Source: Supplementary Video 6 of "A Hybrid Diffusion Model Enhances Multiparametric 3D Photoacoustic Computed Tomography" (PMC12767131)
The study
Photoacoustic imaging uses laser pulses to make tissue emit ultrasound; blood haemoglobin is a main natural source of signal. The authors test whether a deep-learning (diffusion) model can process images made with only some of the 1024 elements of a hemispherical ultrasound detector.

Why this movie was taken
It is the heart recording of the dynamic tests in live rats, using a cluster of 256 neighbouring elements. Four panels, left to right: 1024 full (all elements, the reference); 256 cluster (unprocessed); 256C scratch (model trained only on the small cluster data set); 256C transfer (model first trained on a different, sparse 256-element layout, then adapted). Colour is normalised photoacoustic amplitude, dark blue (minimum) to yellow (maximum); the paper's heart images are maximum amplitude projections. The full array is limited to 5 volumes per second, cluster imaging runs at 20 Hz, so panel clocks can differ; printed time runs 0 to 7.95 s. It is not stated whether the full and cluster panels come from the same recording. No scale bar; wavelength not given for this movie.

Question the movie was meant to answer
How do structural detail and signal changes over time in the heart region compare between the four panels?

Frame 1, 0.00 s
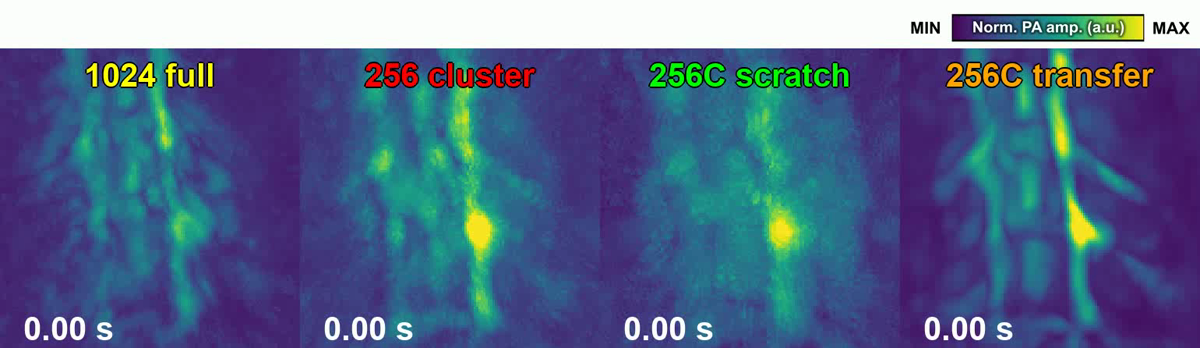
The subject is the chest of a living rat, where haemoglobin in red cells absorbs each laser pulse, warms and expands slightly, and emits ultrasound, so the image maps mainly blood. The heart drives that blood through the chest vessels. An anaesthetised rat's heart typically beats about 5–7 times per second and it breathes about once per second, so pulsation and chest movement could both alter local signal. Sampling at 20 Hz gives about three or four volumes per beat, whereas 5 Hz cannot follow each beat. The experiment asks whether 256 clustered elements plus a diffusion model preserve both vessel anatomy and these changes.

In this first volume, a long blood-filled vessel runs along one side of the chest in all four panels, with a strong focus partway along that is weaker in the full-array reference. The transfer panel resolves this focus as a wedge at a side branch, and shows oblique branches and a fainter parallel vessel flanking segmented midline blocks. These are probably internal thoracic and intercostal vessels beside the sternum; the heart chambers are not identifiable. The reference supports the main layout, but less clearly the finest branches, which the model may have sharpened or partly inferred. One time point cannot reveal cardiac or breathing phase.

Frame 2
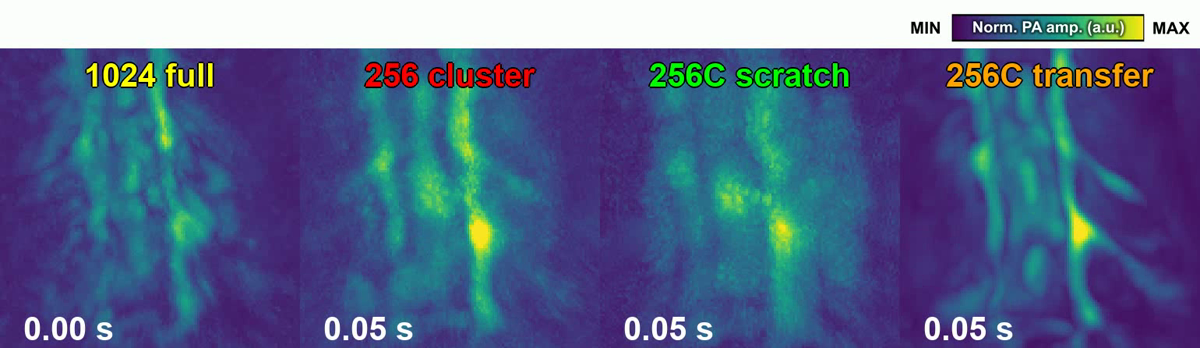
Within 50 ms, roughly a quarter to a third of a typical rat heartbeat, blood signal rises in a patch near the midline, beside the main chest vessel. The patch appears in both the unprocessed cluster and the scratch panel, so the scratch model did not invent it. In the same volume the cluster panel loses a small focus lying between the patch and the upper side branch, and the main vessel's focus shrinks by about a third. Blood passing between chambers of the heart beneath the sternum could make one spot rise as its neighbour falls, and so could a blood-filled structure shifting with the beat. One step cannot separate these, or fully exclude noise. The main vessel hardly moves, which argues against a large breathing displacement.

The transfer panel shows no equally strong patch. Instead, its midline blocks become elongated outlines, the parallel vessel sharpens, and the upper main vessel dims, though it hardly dims in the unprocessed data. Sternal anatomy cannot reshape this fast, so those blocks are less secure as anatomy than I suggested. The full array has not updated, so it cannot arbitrate.

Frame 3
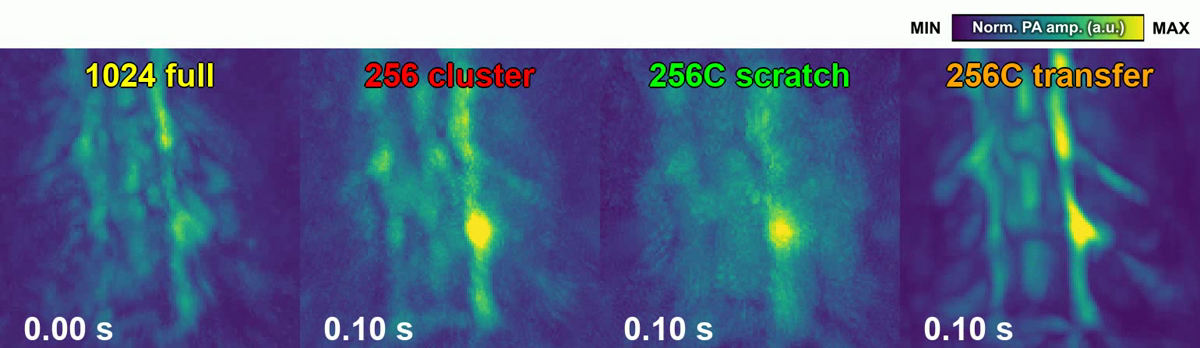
The midline blood signal falls back within 50 ms of its rise. In the unprocessed cluster the broad patch beside the main vessel fades to a faint diffuse band, and the small focus nearer the upper side branch, present at 0.00 s and lost at 0.05 s, returns in the same place. The scratch panel also almost loses the patch. Two neighbouring spots that trade brightness within 100 ms are too fast for a typical breath. They fit blood changing chambers or a heart structure shifting beneath the sternum, and a uniform change in laser energy would not move them in opposite directions. The exchange still needs to recur at the heart rate.

Meanwhile the main vessel's focus strengthens and widens in the cluster and scratch panels almost without moving. A pulse filling the vessel is possible, but so is a small displacement or a change in illumination.

The transfer panel again shows segmented midline blocks and a strong upper vessel, although that vessel changes little in the unprocessed data. This flicker is therefore probably partly model-made. The reference still shows 0.00 s.

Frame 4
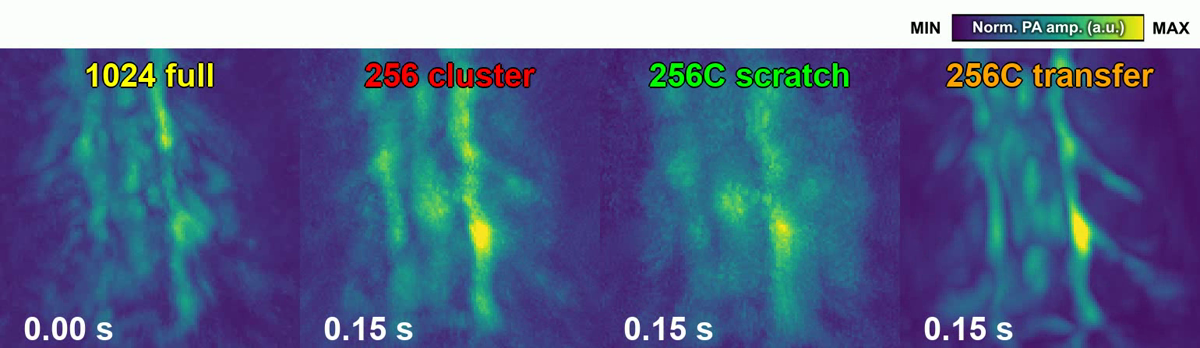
The midline blood signal returns beside the main chest vessel, and the small focus nearer the upper side branch disappears again. The exchange seen between 0.00 and 0.10 s has therefore repeated in the cluster panel, with the patch present in scratch too, so isolated noise is now a less likely cause. The heart or its blood is probably cycling beneath the sternum. If 0.05 and 0.15 s were both peaks, the beat would be about 600 per minute, too fast for an anaesthetised rat. But the patch is slightly weaker than at 0.05 s, especially in scratch, so this volume may only catch it still rising in a slower cycle; 20 Hz sampling is too coarse to tell. A change of illumination on alternate volumes also remains possible, though it would not readily make neighbouring spots change in opposite directions.

The main vessel's focus narrows in the cluster panel and weakens in scratch as the patch returns.

The transfer panel also narrows the focus and sharpens the parallel vessel, as the cluster data support, yet it reduces the patch to thin streaks and dims the upper vessel, which stays strong in the cluster panel.

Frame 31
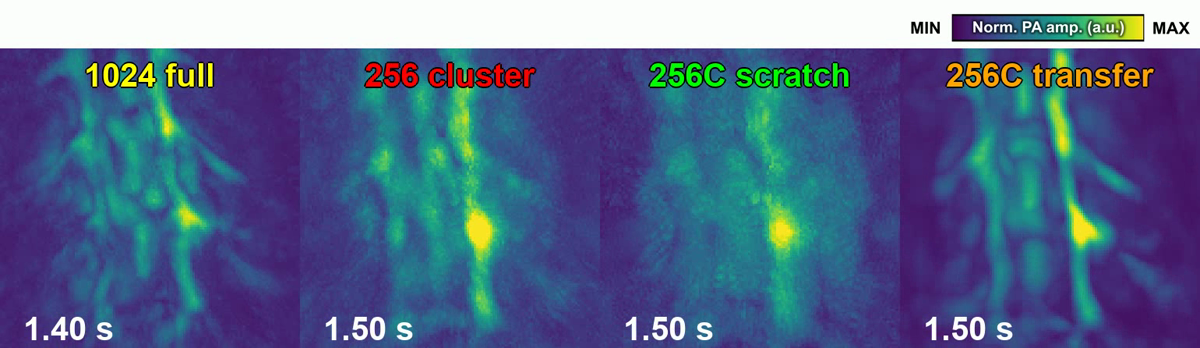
The heart keeps cycling and the chest has also taken one breath. The cluster and scratch midline patch peaks about every 150 ms from 0.20 to 1.40 s, is intermediate at 1.45 s and is gone at 1.50 s, with the small upper focus back. That is about 400 beats per minute, a plausible rat rate, and rules out strict alternation of volumes. The wider main-vessel focus is another phase of the beat, though filling and displacement remain inseparable.

Between about 0.65 and 0.95 s both long vessels slide toward the upper branch and sideways, then return. Near the middle the main vessel has moved about an eighth of the distance between its two side branches. A brief shared movement, much slower than a beat, is probably a breath. The transfer panel breaks up the midline and distorts the side branches during it.

The reference is disturbed at 0.20 s but from 0.40 to 1.20 s resolves neat midline blocks, the wedge and branches from both vessels, so the transfer panel's blocks probably reflect real anatomy. At 1.40 s its vessels are displaced in the same way and its midline is irregular, although the cluster chest is quiet, so the clocks may not be synchronised.

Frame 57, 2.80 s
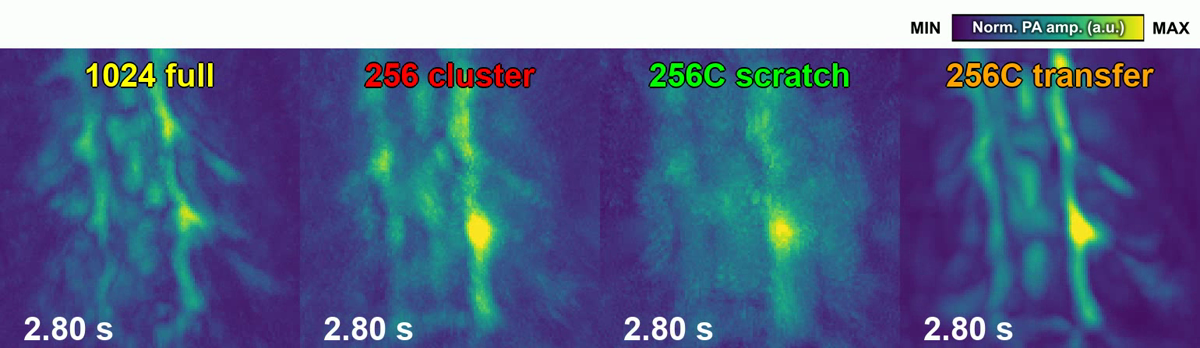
The heart keeps the same rhythm and the chest takes a second breath. The midline patch peaks at intervals of about 150 ms through 2.75 s in the cluster and scratch panels and is gone at 2.80 s, while the small upper focus fades and returns in opposition. From about 2.10 to 2.30 s both long vessels again slide toward the upper branch and sideways, returning by 2.35 s, about 1.4 s after the previous movement. Breathing near 42 per minute is plausible: rats under 2% isoflurane average about 45 (PMC7643991). The vessels then resume their layout, with no lasting gain or loss of blood signal.

In quiet intervals the main vessel's focus narrows as the patch peaks and widens as it vanishes. Distension after ejection could do this, but so could displacement.

The transfer panel follows the beat mainly by dimming the upper main vessel at 2.75 s, whereas that vessel brightens slightly in the cluster, so this change is probably model-made. During the breath it blurs or breaks the vessels. The reference is sharp from 1.60 to 2.60 s, midline blocks included, then displaced at 2.80 s as at 1.40 s. It therefore probably shows breaths too, but at different clock times.

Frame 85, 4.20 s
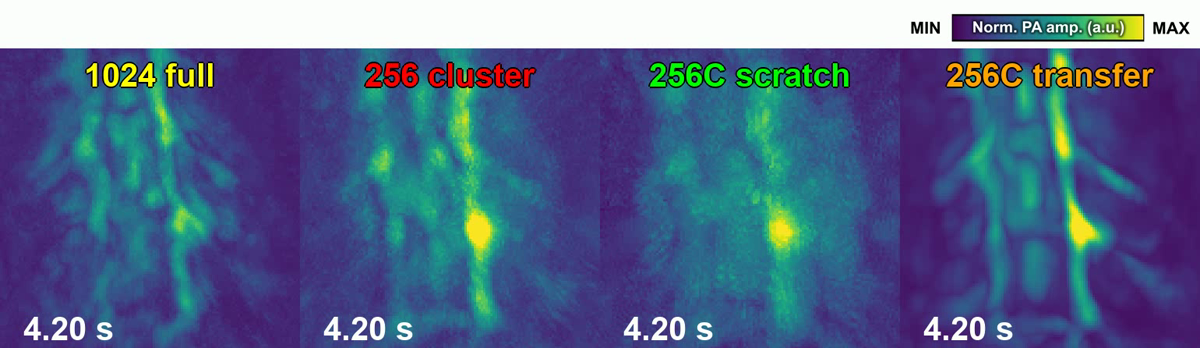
The heart is still cycling, and a third breath has passed beneath the detector. In the cluster and scratch panels the midline patch is low at 4.05 s, appears at 4.10 s, strengthens at 4.15 s and has faded at 4.20 s. This rise spans two volumes because 20 Hz sampling catches each roughly 150 ms beat at slightly different phases. From about 3.50 to 3.75 s both long vessels slide toward the upper branch and return, 1.4 s after the previous movement. The patch at 3.50 s, as this breath begins, is the brightest so far. Breathing may have changed cardiac filling or brought the heart into better view. The layout and average signal then recover, so neither has changed lastingly.

The reference resolves midline segments, the wedge and branches from both long vessels from 3.20 to 4.00 s. At 4.20 s its midline is irregular and its vessels weaker and displaced, 1.4 s after the last such volume. This is probably its own breath, since the cluster chest is quiet then.

In the quiet interval the transfer panel keeps this anatomy clear, but turns the 4.10 s patch into a faint band. During the breath it breaks the lower main vessel and side branch.

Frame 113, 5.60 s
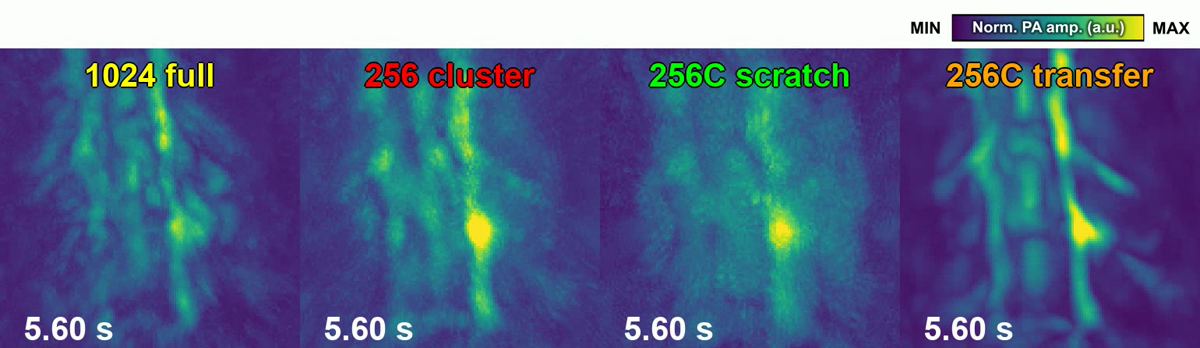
The heart keeps its rhythm and the chest breathes again, with the vessels back in their usual layout by the end. In the cluster and scratch panels the midline patch is low at 5.45 s, jumps up by 5.50 s, is weaker but present at 5.55 s, and is gone at 5.60 s, so sampling now catches the slower part of the fall in a beat of about 150 ms. From about 4.95 to 5.20 s both long vessels slide toward the upper branch and return. This is the fourth such movement at about 1.4 s spacing, and the patch is again bright within it, at 5.05 s.

The transfer panel does not keep the patch as one pulsing spot. At 5.50 s the gap between the midline segments and the main vessel fills faintly, while the tissue on the far side dims. It also moves the main vessel's focus along the vessel; the cluster focus mainly narrows, so this shift is probably largely model-made.

The reference is displaced at 4.20 and 4.40 s, sharp from 4.60 to 5.40 s and disturbed again at 5.60 s. Its 1.4 s rhythm is therefore breathing-like, but out of step with the cluster movements.

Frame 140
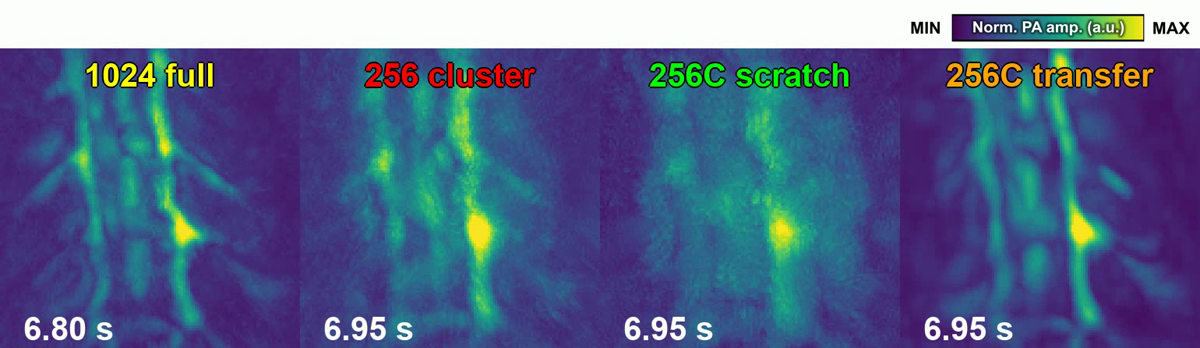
The heart is still beating steadily through a fifth breath. In the cluster and scratch panels the midline patch is low at 6.80 and 6.85 s, flares at 6.90 s and is gone at 6.95 s. Counting every peak since the start gives one beat per 152 ms, near 395 per minute. From about 6.35 to 6.60 s both long vessels again slide toward the upper branch and return, leaving the layout and average blood signal unchanged.

The reference is displaced at 5.60 and 5.80 s and sharp from 6.00 to 6.80 s. Breathing explains these brief displacements better than cardiac phase, because a heart at this rate sampled at 5 Hz should seem to cycle about every 0.65 s, not every 1.4 s. A faster waxing and waning of the reference's main-vessel focus, near that shorter period, does occur between the disturbed volumes. The full array therefore probably carries the heartbeat too, but aliased to a false slow rhythm.

The reference shows the upper side branch joining the main vessel, whereas the transfer panel leaves it detached at 6.85 and 6.95 s. At 6.90 s that panel also splits the main focus in two while the cluster's only narrows, so both breaks are probably model-made.

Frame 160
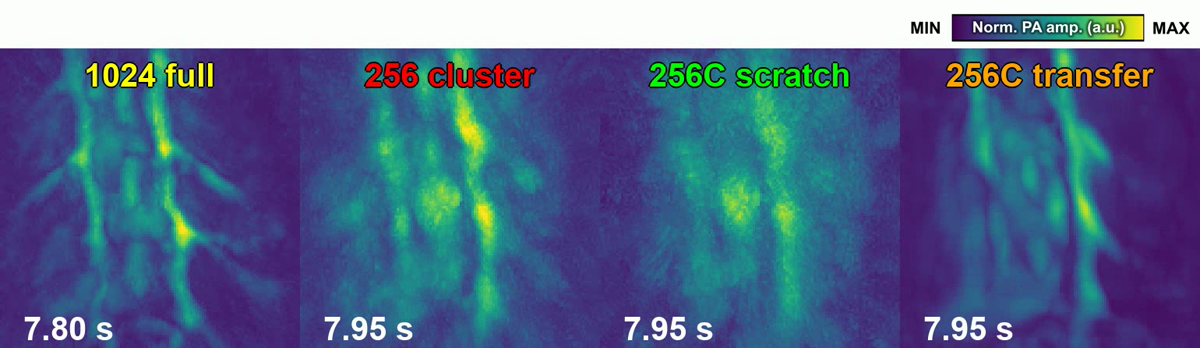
The heart keeps its rhythm while another breath begins. In the cluster and scratch panels the midline patch is strong at 7.80 s, fades at 7.85 and 7.90 s, and returns at 7.95 s, again a beat of about 150 ms. Early sideways movement at 7.85 s becomes a clear slide of the main vessel toward its upper branch at 7.90 s, and by 7.95 s it has moved more than a tenth of the distance between its two side branches. The parallel vessel shifts with it, so the body is moving rather than one vessel filling. This is the sixth such movement at about 1.4 s spacing, and the only one the recording does not follow back to rest.

The transfer panel copes poorly, as in earlier breaths. At 7.90 s it breaks the lower main vessel and bends its focus onto the side branch, though the cluster vessel stays continuous; at 7.95 s slanted streaks replace the midline segments and patch.

The reference is disturbed at 7.00 and 7.20 s, 1.4 s after its previous breath, then sharp from 7.40 to 7.80 s. Its breaths keep falling while the cluster chest is still, so these panels cannot be one synchronised recording.

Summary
Haemoglobin reveals two probable internal thoracic vessels beside the sternum, their side branches, and a midline patch that probably pulses with the heart beneath. The patch peaks about every 152 ms from start to end (roughly 390–395 beats per minute). The early peaks at 0.05 and 0.20 s already fit, so there was no separate 100 ms rhythm. In the cluster panel a small focus nearer the upper side branch dims whenever the patch brightens. Slower movements, centred near 0.8, 2.2, 3.6, 5.1 and 6.5 s and beginning again at 7.80–7.85 s, slide both long vessels along and across the chest for about 0.3 s, then release them. At one per 1.4 s they are probably breaths, about 42 per minute, close to the 45 reported for rats under 2% isoflurane (PMC7643991). Between breaths the same layout returns, with no lasting gain or loss of blood signal.

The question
Partly answered. In quiet intervals the transfer panel gives the clearest vessels, branches and midline segments, and most sharp reference volumes support them. The cluster and scratch panels blur fine structure but carry the heartbeat patch in nearly the same way. Transfer largely loses it: the patch region dims slightly as a whole while the gap beside the vessel fills. It also dims the upper main vessel at the patch's peak, when the cluster's is unchanged or slightly brighter, so that change is mostly model-made. During breaths it breaks vessels that stay continuous in the cluster. Scratch therefore keeps rhythm with little anatomical gain, whereas transfer gains anatomy but falsifies local amplitude. The paper's 128-element heart movie has the same reference and matching beats and breaths; there the transfer panel keeps the patch, so losing it is not inevitable. The 5 Hz reference can check anatomy but not individual beats.

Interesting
First, patch and small focus trade brightness within each beat. Atria and ventricles fill at opposite phases, as gated photoacoustic imaging of rat hearts shows (PMC9807634), so two chambers could explain it; so could one structure sliding beneath the sternum. The opposition is secure, its cause is not. ECG-gated volumes viewed at separate depths would decide. The main vessel's focus also narrows as the patch peaks, from either a delayed pulse or displacement.

Second, the reference's breaths fall near 1.4, 2.8, 4.3, 5.7 and 7.2 s, about 0.6–0.7 s after the cluster's, and move the vessels the same way. A shared clock would make them coincide, so the recordings are separate or unsynchronised; confidence is high. Between breaths the reference's vessel focus varies at about 1.5 Hz, which is where 5 Hz sampling would place a 6.5 Hz heart. That supports a similar heart rate with moderate confidence. Subsampling the full data would allow a true comparison.

Third, the two brightest patch volumes fall within breaths (3.50 and 5.05 s), but other breaths do not stand out. Breathing may change cardiac filling or the view of the heart. Confidence is low; airway pressure with a brief ventilator pause would test it.

